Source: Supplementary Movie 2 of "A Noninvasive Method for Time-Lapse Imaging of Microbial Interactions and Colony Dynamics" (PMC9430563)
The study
The authors describe BacLive, a way to film living bacterial colonies in 3D by confocal microscopy from below, through the agar, with an ImageJ macro that crops the image stacks to follow the sinking agar surface.

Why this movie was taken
It is an example of two species growing near each other on LB agar at 28°C. Green is Pectobacterium carotovorum, a plant pathogen, expressing GFP; cyan is Bacillus amyloliquefaciens FZB42, a plant-beneficial bacterium, expressing CFP. The imaged position lies between the two colonies. Single panel: colonies are drawn as computed solid surfaces (Imaris) in a box, so surface texture is partly a product of rendering, and the viewing angle differs between the first and last frames. Stacks were typically taken every 30 min. Scale bar 50 µm. The printed clock runs from about 10:30 to 23:30 (h:min); the caption gives 18–36 h, and how the two relate is not stated.

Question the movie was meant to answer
How do the edges and the 3D shape of the two colonies change over time in the region between them?

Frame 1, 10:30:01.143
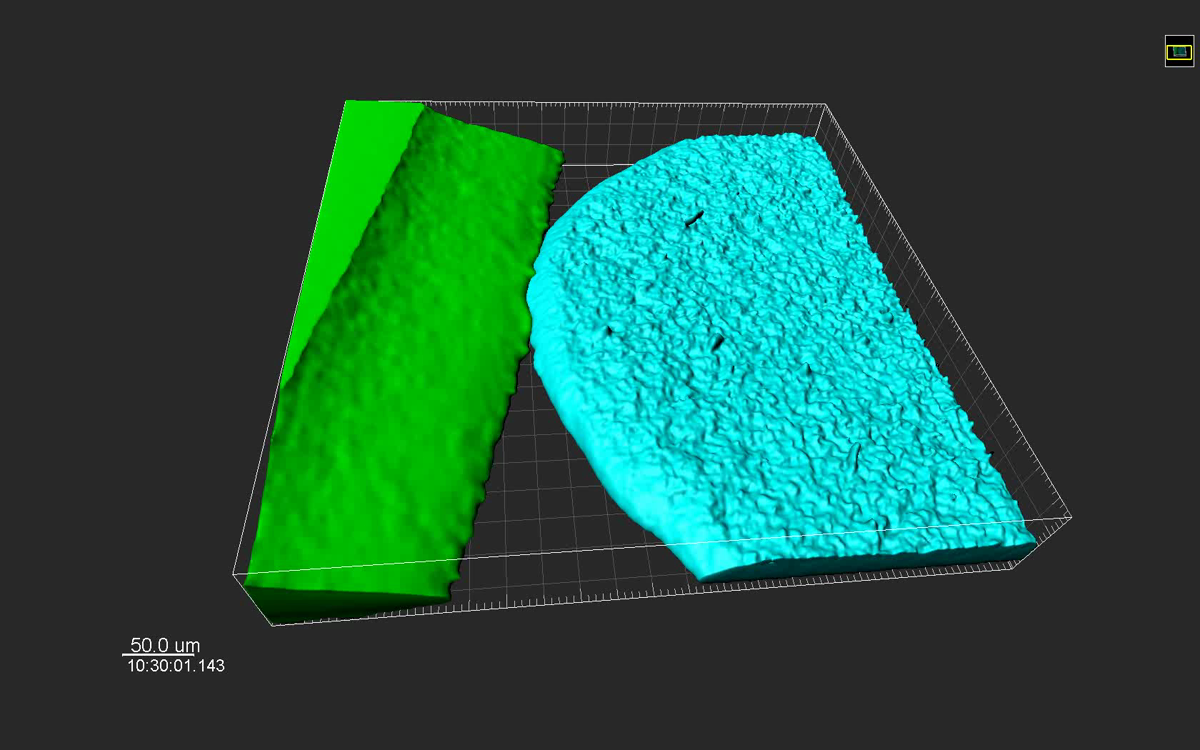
Two bacterial colonies are growing toward each other on a shared agar surface, and the movie asks how their facing edges and heights change as the space between them shrinks. *Pectobacterium carotovorum*, a Gram-negative soft-rot pathogen, is reported by GFP; *Bacillus amyloliquefaciens* FZB42, a Gram-positive plant-beneficial species, by CFP. A colony normally widens as well-fed cells at its rim divide and push outward or move, and thickens as cells pile up behind. Neighbours also draw on the same nutrients, and FZB42 is known from other work to secrete lipopeptides and polyketides that can inhibit competitors or help it spread. None of these molecules is labelled here, so the movie can show territory and shape but not the cause.

At this point the colonies are still mostly separate. *Pectobacterium* forms a wedge, thin at its nearly straight front and rising toward its interior, where the flat face suggests it extends beyond the imaged volume. *Bacillus* forms a broader, lower plateau with a steeper, rounded margin, and its convex front already reaches, or nearly reaches, the *Pectobacterium* edge at one point, with bare agar on either side. That bulge probably reflects the curve of an expanding colony; one frame cannot show which front is moving. The *Bacillus* wrinkling may be partly rendering.

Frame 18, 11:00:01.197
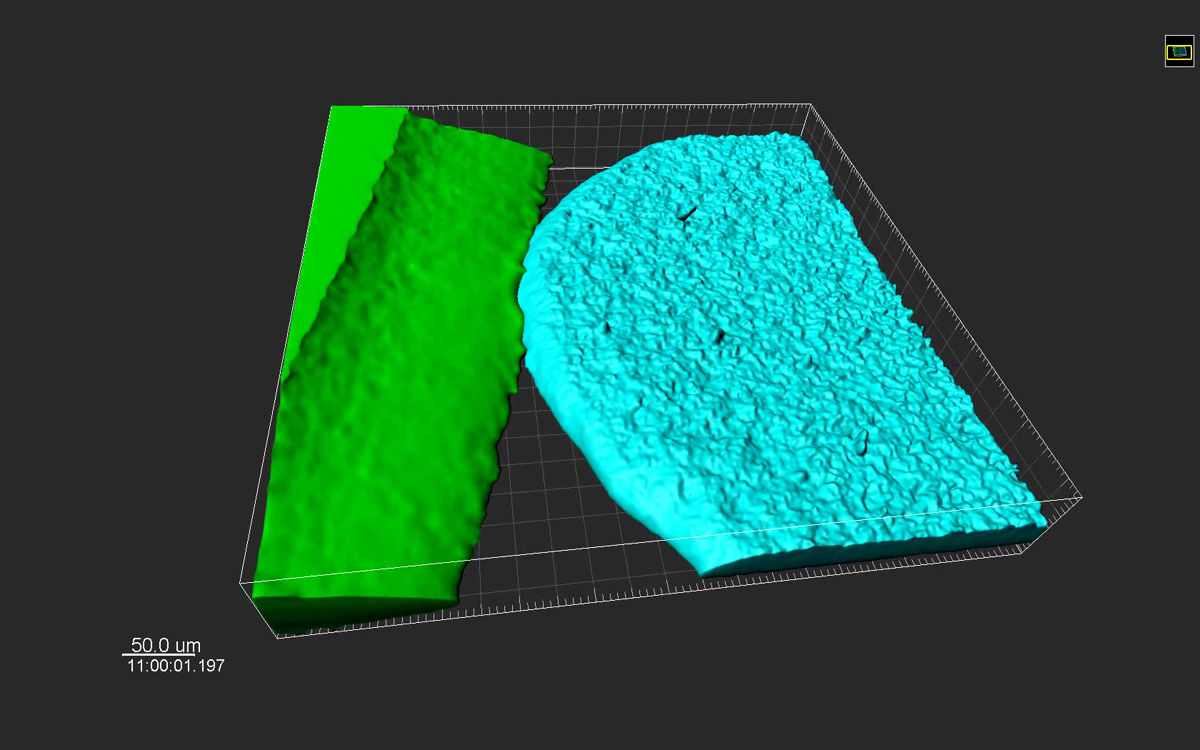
*Bacillus* gains ground over this half hour and *Pectobacterium* does not. With the slow turn of the view allowed for, the *Bacillus* margin has moved about 7 µm into the bare agar at the near cut and about 4 µm at the crest, while *Pectobacterium*'s rim stays within a few micrometres of its starting line. *Bacillus* cells near the rim are probably dividing and pushing outward, or moving. *Pectobacterium* may be limited by nutrients or by inhibitory secretions, or may simply have finished spreading earlier; this interval cannot tell which.

The larger pits in the *Bacillus* plateau stay in place while the margin moves, so the colony is extending at its edge rather than sliding as a whole. The finer wrinkles change, perhaps through small cell rearrangements or the surface calculation. At the near cut the layer keeps a thickness of about 20 µm, so it is spreading without visibly thickening. *Pectobacterium* keeps its wedge shape.

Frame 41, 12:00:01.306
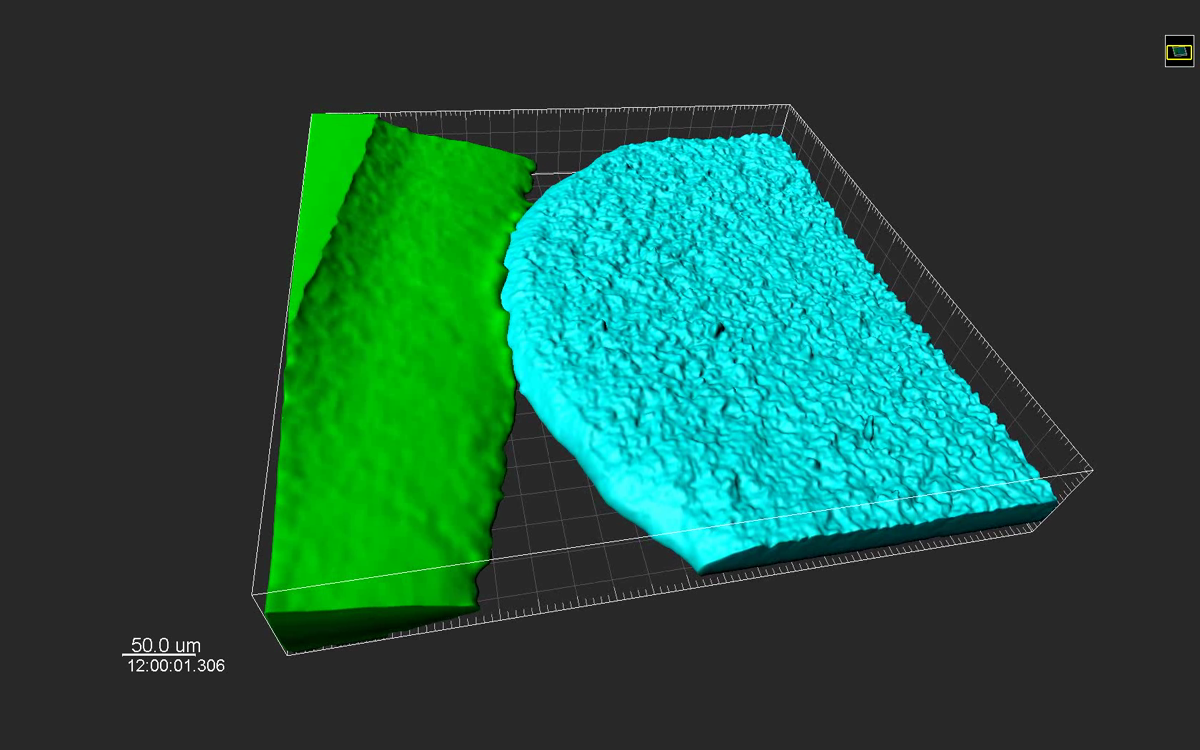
*Bacillus* is closing the space between the colonies by itself. In this hour its margin advances about 12 µm into bare agar at the near cut and roughly 8 µm at the crest, while *Pectobacterium*'s free rim stays within about 2 µm of where it was. Contact therefore spreads some 20 µm along the near shoulder because *Bacillus* grows into a standing edge. Meeting the neighbour has clearly not arrested *Bacillus*.

*Pectobacterium* now has a concave edge that fits the bulge, with a slightly raised lip beside it. Since *Bacillus* is the side that moves, its margin is probably pushing *Pectobacterium* cells up ahead of it; local growth of the lip is another explanation. No layer of one species is visible on top of the other.

The clipped top of *Pectobacterium* is smaller because its detected surface has sunk by several micrometres. *Bacillus* keeps the same base and top, so a shift of the crop is unlikely; the colony is flattening there, or its GFP is weakening. Two of the larger *Bacillus* pits have closed or faded; the central ones persist.

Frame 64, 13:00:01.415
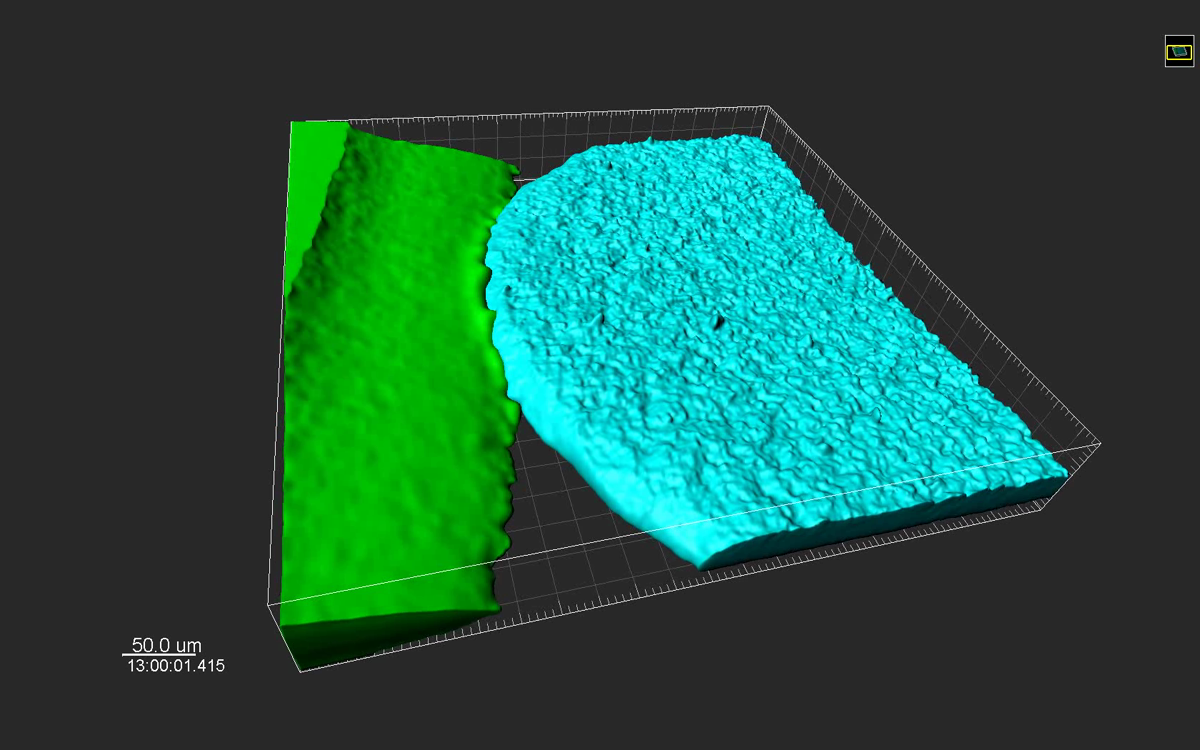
*Bacillus* keeps driving the join. Its near-side margin advances about 14 µm and its crest about 8 µm, so contact extends some 20 µm further around the near shoulder and the far-side gap is nearly closed. *Pectobacterium*'s free rim does not move outward. *Bacillus* cells near the rim are therefore probably still dividing and pushing outward despite the neighbour, whereas *Pectobacterium* holds its line, for a reason the movie does not report.

Where the colonies touch, *Pectobacterium* is more deeply indented and its raised lip is longer and clearer, which supports cells being pushed up by *Bacillus*. Small lobes now mark *Pectobacterium*'s free edge and the *Bacillus* crest. On the *Pectobacterium* side they mark an uneven standing rim rather than advancing groups, and rendering may exaggerate them. Neither species visibly climbs over the other.

The clipped top of *Pectobacterium* shrinks again while its height at the near cut hardly changes, so the loss of detected height is greatest in the tall interior. *Bacillus* loses more small near-side pits while the large central one persists, probably as neighbouring cells fill the low spots.

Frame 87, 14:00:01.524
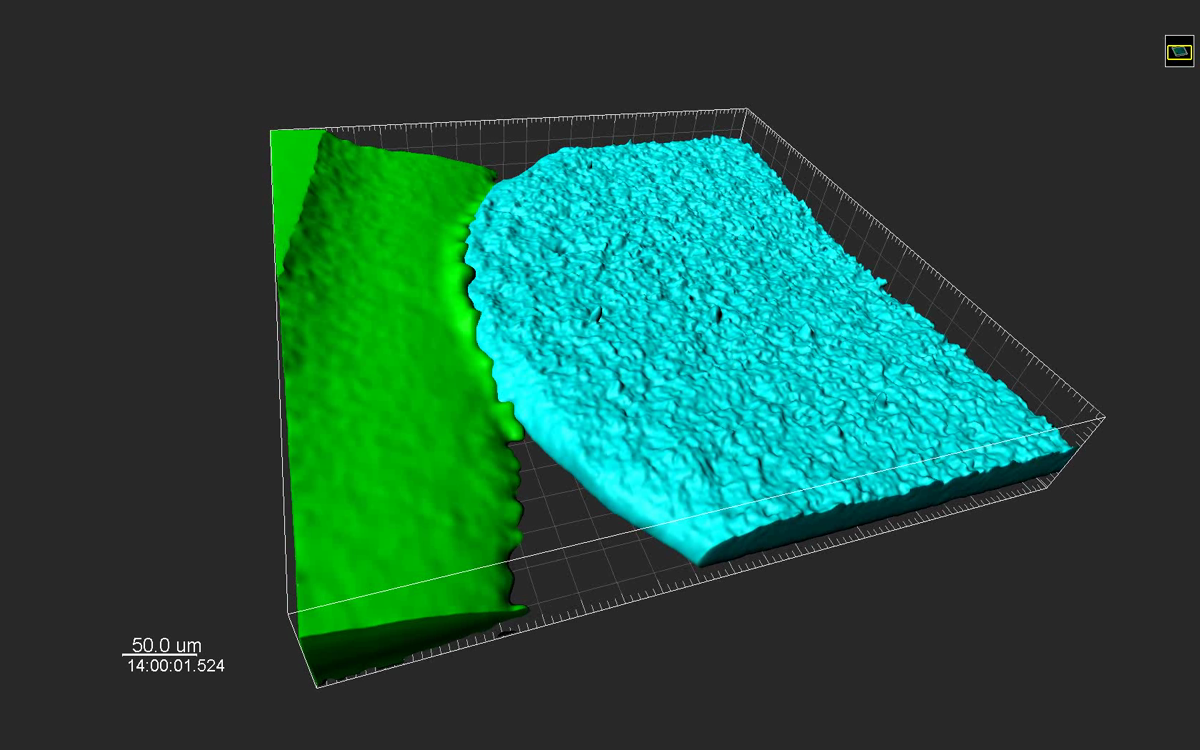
*Bacillus* seals the far side and goes on advancing on the near side. Its far margin now meets *Pectobacterium* up to the end of the imaged volume, and at the near cut it gains about 12 µm of bare agar. *Pectobacterium*'s free rim gains none: its main edge at the cut has drawn back a few micrometres, leaving only a thin tip at the old line, low and level with the *Bacillus* base. Thinning or dimming of the outermost cells would explain this better than retreat of living cells, though neither is measured.

At the crest the border has moved nearly 10 µm further into *Pectobacterium*'s side, and the lip there is longer and knobbly, its small mounds lying against lobes of the *Bacillus* crest. *Bacillus* is probably pushing cells up unevenly as it comes, but rendering may exaggerate the lobes. No layer of one species is visible over the other.

*Bacillus* keeps its large central pit, and a smaller one nearby has become more distinct, so cells are not simply filling low spots everywhere. The clipped top of *Pectobacterium* shrinks slightly again.

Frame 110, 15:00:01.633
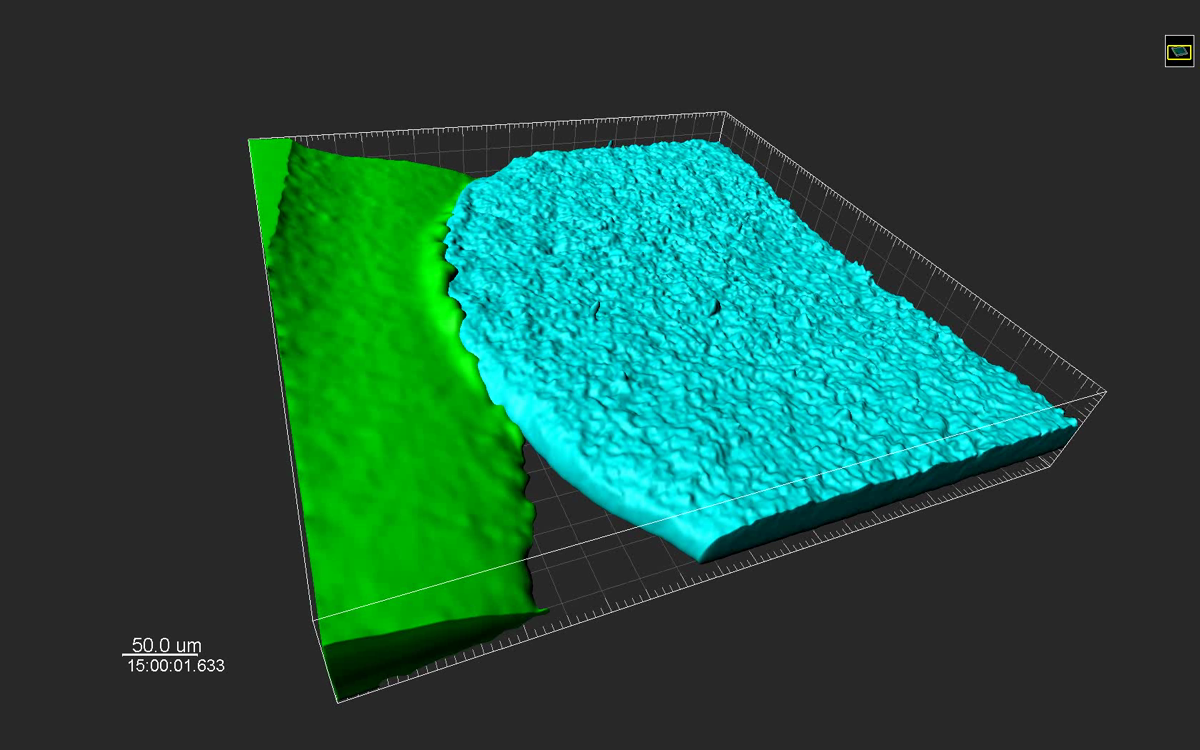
*Bacillus* alone expands into the last bare agar. The near-side gap narrows by about 10 µm, all of it from the *Bacillus* margin, while *Pectobacterium*'s main rim slips back a few micrometres and keeps only a thin tip at its old line. That slippage is why the meeting point has hardly moved along the border: *Bacillus* comes forward, but the detected *Pectobacterium* edge beside it recedes. Thinning, dimming or loss of rim cells could all do this.

Along the border, *Pectobacterium*'s knobbly lip has merged into a smoother, more continuous ridge around the *Bacillus* crest. The crest has moved roughly another 8 µm forward, so *Bacillus* is probably pressing the ridge together as it advances. Neither colony visibly lies over the other.

*Bacillus* now sags along the middle of the side cut farthest from *Pectobacterium*, so older parts of its plateau are thinning, or dimming in CFP, while its margin grows. The larger central pit has shrunk to a slit while its smaller neighbour has opened, so local height or signal keeps shifting.

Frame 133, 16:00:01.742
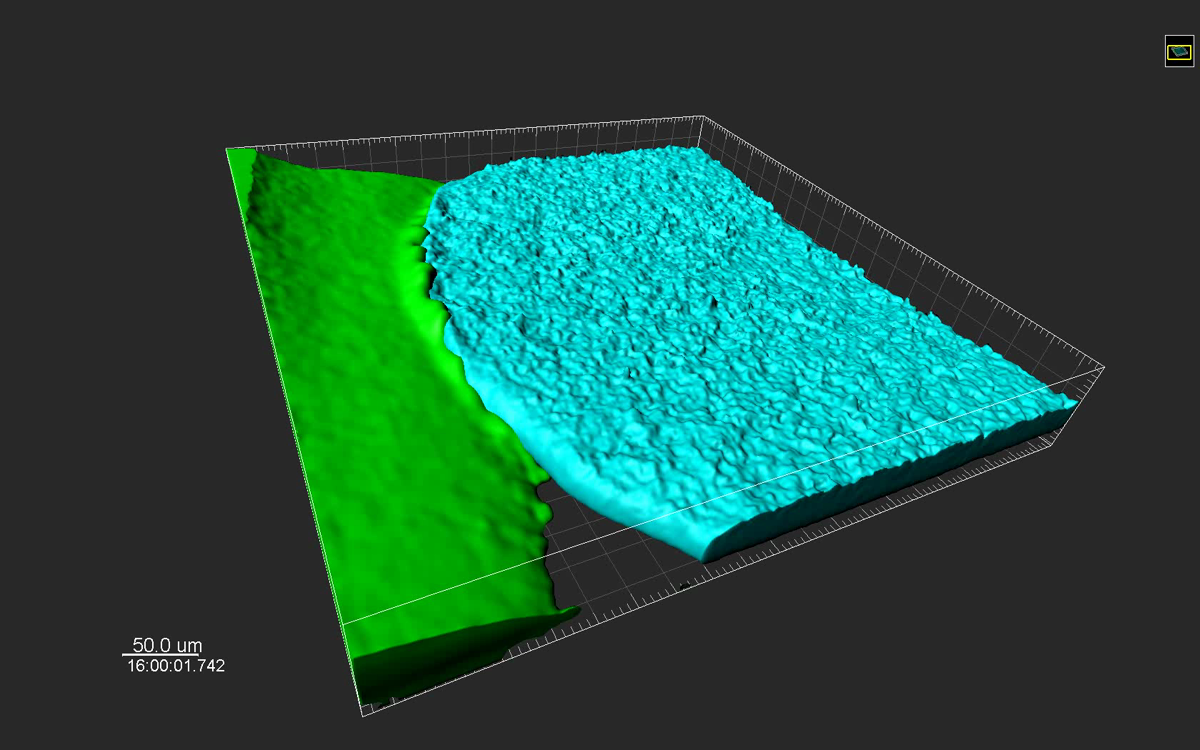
*Bacillus* now seals the near-side gap as well as growing into it. Over this hour its margin advances about 12 µm at the near cut, and because that margin lies almost parallel to *Pectobacterium*'s edge near the border, contact runs nearly 30 µm further around the shoulder. *Pectobacterium*'s main rim gains nothing. Its thin tip at the cut disappears at 15:30 and returns at 16:00 at the same place, so the outermost layer is probably present but close to the detection limit. Rounded lobes on this edge are more likely an unevenly detected rim than groups of cells advancing.

*Pectobacterium*'s ridge now extends along the newly joined shoulder as separate mounds, as expected if *Bacillus* pushes cells up wherever it arrives. At the crest, toothlike *Bacillus* lobes and dark notches show that the ridge is not uniformly smooth; neither colony clearly crosses over.

*Pectobacterium* is clipped less again, its detected interior still sinking while *Bacillus* keeps its level, so thinning or weaker GFP is more likely than a crop shift. The slitlike *Bacillus* pit has closed and its neighbour has shrunk.

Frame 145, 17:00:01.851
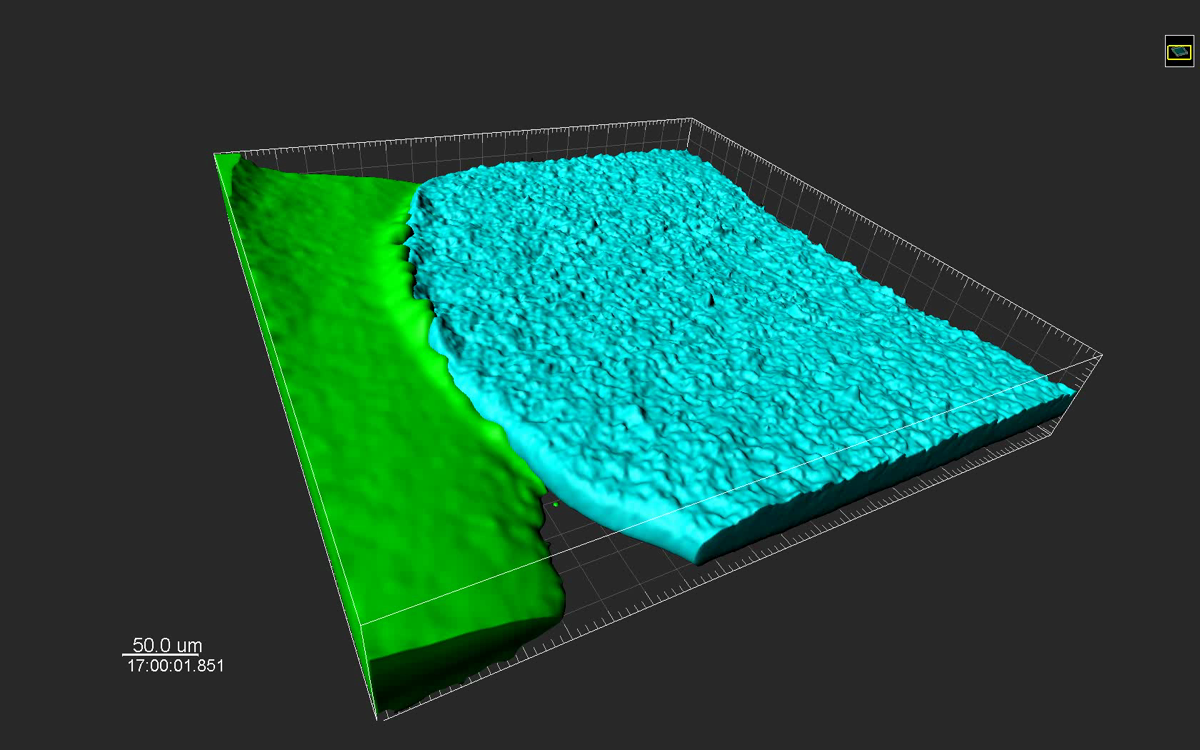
*Bacillus* keeps advancing at its steady pace, about 12 µm this hour at the near cut, while *Pectobacterium*'s detected rim draws back by about 5 µm. The thin tip of *Pectobacterium* at the cut is gone by 16:30, leaving a GFP speck at the old line, and by 17:00 the rim is blunter and rounded. A thin outer layer has probably dropped below detection. Nutrient shortage, *Bacillus* secretions, cell loss or fading GFP could each do that.

The most prominent *Pectobacterium* lobe persists at 16:30 but leaves only an isolated GFP speck by 17:00, and the edge around it is smoother. This fits remnants of a rim losing signal rather than cells moving outward, since the speck lies inside the line the rim held at the start.

Contact moves roughly 15 µm further along the shoulder, and beside it *Pectobacterium*'s mounds merge into a more continuous ridge, as expected if *Bacillus* presses cells together. The border at the *Bacillus* crest stays notched as it moves forward, with no visible crossing.

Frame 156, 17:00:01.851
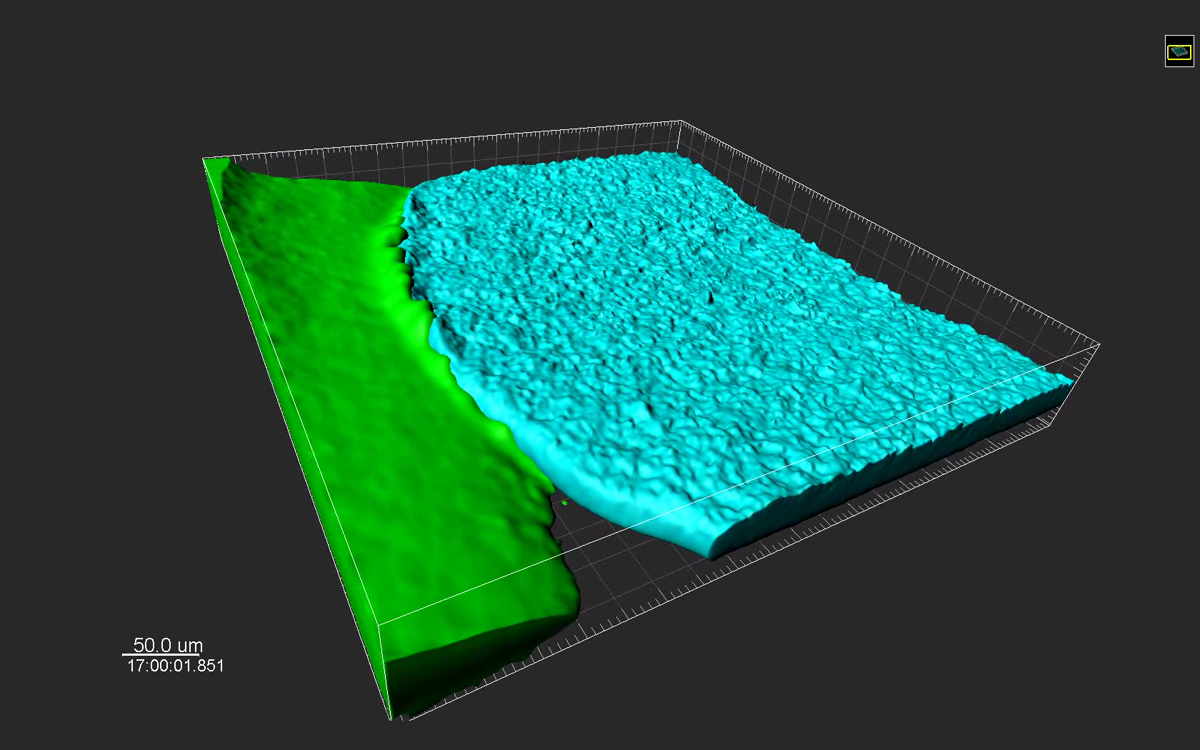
Neither colony grows, retreats or rearranges here, because the clock stays at 17:00. The same two cell masses are being turned, so any difference is one of viewpoint.

The second angle does test the last readings. *Pectobacterium*'s rim is still blunt at the near cut, and its ridge still follows the *Bacillus* shoulder, so both belong to the computed colony shape rather than to one view. The GFP speck remains separate in the bare agar, inside the line *Pectobacterium*'s rim held at the start; it is probably all that is detected of a thin, dim layer, though a few isolated cells are possible. The ridge's brightness is probably light on its slope and should not be read as stronger GFP.

The open gap looks almost equally wide from both angles, so a turn this small cannot account for its narrowing by about 12 µm an hour as *Bacillus* advances. *Pectobacterium*'s clipped top looks slightly narrower with no time passing, so perspective adds a little; but its detected surface has truly sunk over the hours, because *Bacillus* beside it has kept its level.

